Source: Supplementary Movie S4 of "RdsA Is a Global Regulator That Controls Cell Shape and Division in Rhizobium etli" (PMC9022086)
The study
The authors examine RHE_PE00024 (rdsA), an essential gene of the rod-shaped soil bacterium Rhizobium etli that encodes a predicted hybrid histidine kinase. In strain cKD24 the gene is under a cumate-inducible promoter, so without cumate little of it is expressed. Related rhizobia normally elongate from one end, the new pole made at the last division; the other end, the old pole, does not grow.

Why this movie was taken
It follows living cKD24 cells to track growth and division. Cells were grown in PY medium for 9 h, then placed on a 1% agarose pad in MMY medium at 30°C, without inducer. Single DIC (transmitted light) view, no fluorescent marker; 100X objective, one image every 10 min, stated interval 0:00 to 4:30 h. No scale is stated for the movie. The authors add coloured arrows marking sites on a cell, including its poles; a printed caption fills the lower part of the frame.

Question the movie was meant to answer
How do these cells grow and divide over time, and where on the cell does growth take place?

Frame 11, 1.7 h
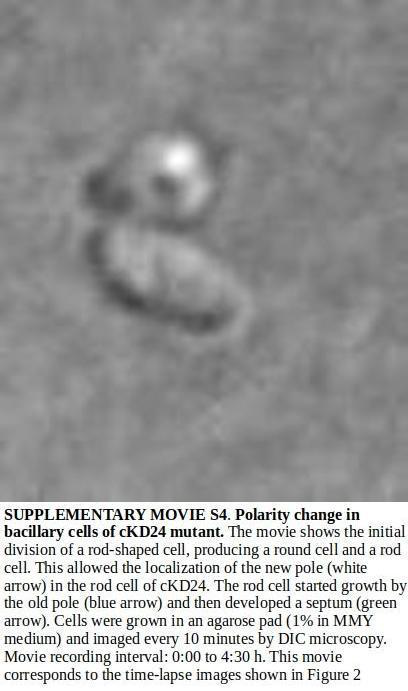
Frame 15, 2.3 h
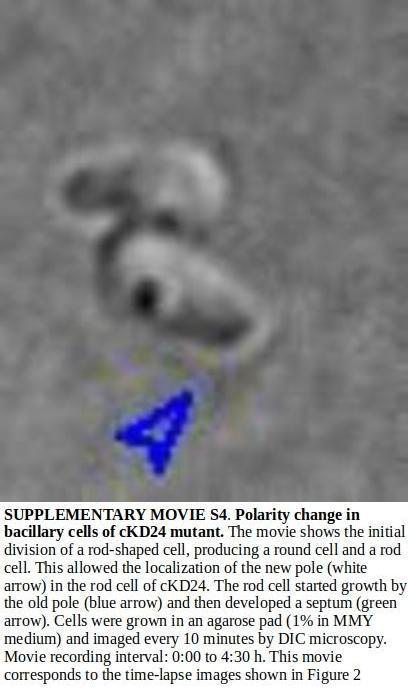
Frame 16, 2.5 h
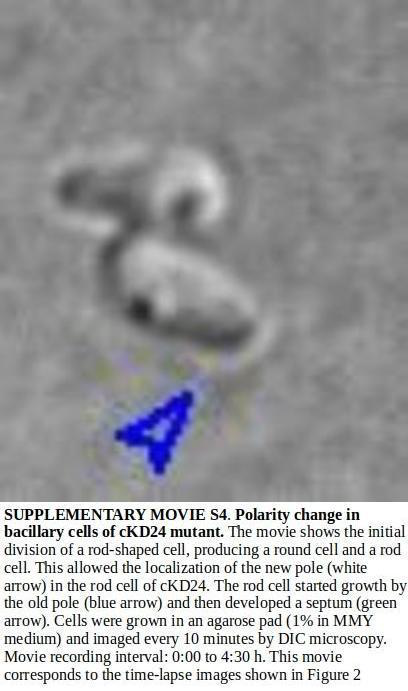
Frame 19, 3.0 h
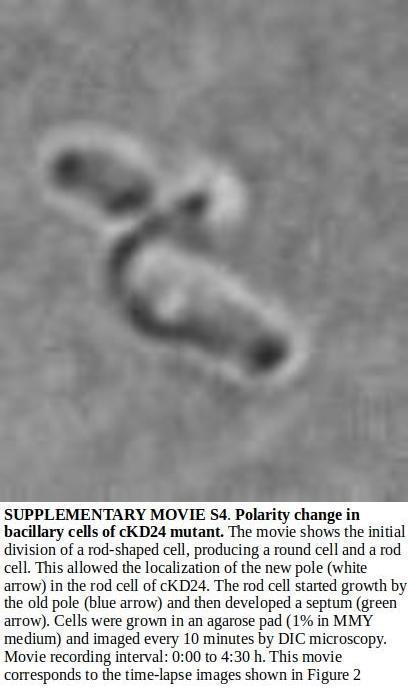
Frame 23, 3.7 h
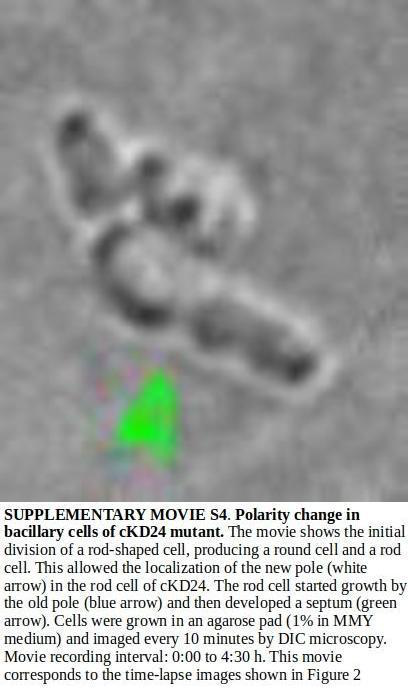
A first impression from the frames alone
The round cell behaves like a budding mother: it makes two successive narrow outgrowths from about the same side. Seen: a dark flank feature at 1.5-1.7 h lengthens into a lobe that looks separate by 3.0 h. A knob at 3.5-3.7 h then lengthens into a second narrow projection by 4.5 h, beside the first, while the round body persists. Established: related rhizobia normally elongate at one pole and then divide near mid-cell. Inference: with little RdsA expected, the round cell has not lost polarity altogether. It keeps one confined, reusable growth zone, so a misshapen mother may produce near-normal narrow rods. The caption discusses only the rod, so this half of the lineage is not described in the material supplied.

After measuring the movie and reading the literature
Round mutant cell grows two successive side outgrowths
In one filmed lineage, a round Rhizobium cell short of the protein RdsA grows a narrow outgrowth beside its division site and, about two hours later, a second one on the same side, much as expected if growth restarts at the newest end and as the paper describes in general terms.

What cannot be tested comes first. No wall label, pole marker, z-stack or induced control movie is available, and the body's rotation is unknown, so mechanism and any role of RdsA are untested. The count is one round cell and two outgrowths, the second unfinished.

The observation holds within that count. After the rod and round cell part, a dark spot on the round cell's lower-left flank (1.5 h) becomes a lobe beside the junction, and its tip moves from 81 to 154 px from the body centre between frames 11 and 21. A bright bar crosses its base from frame 16. A second knob appears on that flank at frames 22-23 and its tip moves from 70 to 127 px by frame 28. The opposite flank shows no projection. The round body persists but changes shape.

Several results narrow the claim. With realistic error in the picked centres, the second knob lies 28 degrees (13-43) from the first lobe's base: same side, not proven same point. At frame 22 the knob is joined more closely to the first lobe than to the body; from frame 24 it joins only the body. When the first lobe truly separated is unknown, because my path test also missed the authors' marked rod septum in most frames. Focus changes blur the first lobe's onset.

The interpretation is partly supported. Growth confined to one side fits the shapes, but 'a reusable zone' adds little to the ordinary rule: siblings resume growth from the former division site, so a cell that grows and divides at its new pole gets another new pole on that side. I put this at about 65%, the rest going to a split neck, neighbouring ectopic sites, a fixed zone or rolling.

The other movies do not repeat the two-cycle pattern (0 of 2). In Movie S2 the smaller round cell begins one faint projection beside its junction just before the end, which fits the new-pole reading. In Movie S3 growths arise at opposite ends, which speaks against a single zone in every round cell.

The paper states that most round cells making rods did so 'solely from a single point', yet also that no pattern of growth sites was found. Figure 2 shows this same cell with the first outgrowth unmarked and another round cell lengthening on the side where a rod already lies. Nearest related work describes single-budded spherical cells after GPR depletion and splitting poles after PopZ loss.

Verdict: a real, undescribed detail of one lineage, largely covered by the paper's own statement and the new-pole rule.

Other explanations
1. A fixed, reused growth zone distinct from the new pole. For: same flank twice. Against: O2 is offset from O1's base, S3 shows separated sites, and it predicts nothing here that the new-pole rule does not. About 10%.
2. O2 grows from O1's base, or both are arms of one neck that split, as in popZ branching. For: frame 22 path (-33 to O1, -21 to body). Against: from frame 24 O2 joins only the body. About 12%.
3. Neighbouring ectopic sites chosen without memory. For: the angular offset, S3, and the authors' statement that they saw no pattern. Against: both lie beside recent division sites. With two events this cannot be excluded. About 10%.
4. A pre-existing part rolled into view, or focus. For: focus change at O1's onset; pivoting. Against: steady lengthening over many frames and two distinct rods at the end. About 3%.

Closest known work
Nearest: PMC9022086 (opened), same strain, same movie; single-point production of rods by round cells is stated. Left as new: only that in this one cell a second outgrowth follows on the same side.
PMC8262873 (opened): Agrobacterium lacking GPR gives spherical and 'bowling-pin' cells with a single bud; wall synthesis is dispersed and some spherical cells divide; serial outgrowth not found in the passages read.
PMC5686542 (opened): popZ loss gives splitting growth poles and new poles 'over and over again', in branched rods rather than a round mother.
PMC8546619 (opened): new poles resume growth from the division site; faropenem gives a large round cell beside a rod.
PMC7822825 (opened): growth-focus inheritance and inverted polarity in S. meliloti; bears on the rod half.
PMC7327166 (opened): Rgs/Tol-Pal depletion gives shortened, rounded cells; no such lineage in the passages read.

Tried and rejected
Deviation-mask segmentation for cell area: fragmented as contrast polarity changed; not used.
Axis profile as a septum test: finds the rod septum (+21 in frame 24) but also gives +9 to +19 between O2 and the body in frames 23-27; not specific.
Least-barrier path as an attachment test: misses the marked rod septum in frames 23 and 26-28, so my earlier statement that O1 is free only from frame 24 is withdrawn; used only to compare O2's two possible parents.
'Same site' from tip bearings: weakened by the jitter test and reduced to 'same side'.
No test possible here: wall label, pole marker, z-stack, body rotation, induced control movie, more lineages. Sizes in micrometres not claimed.

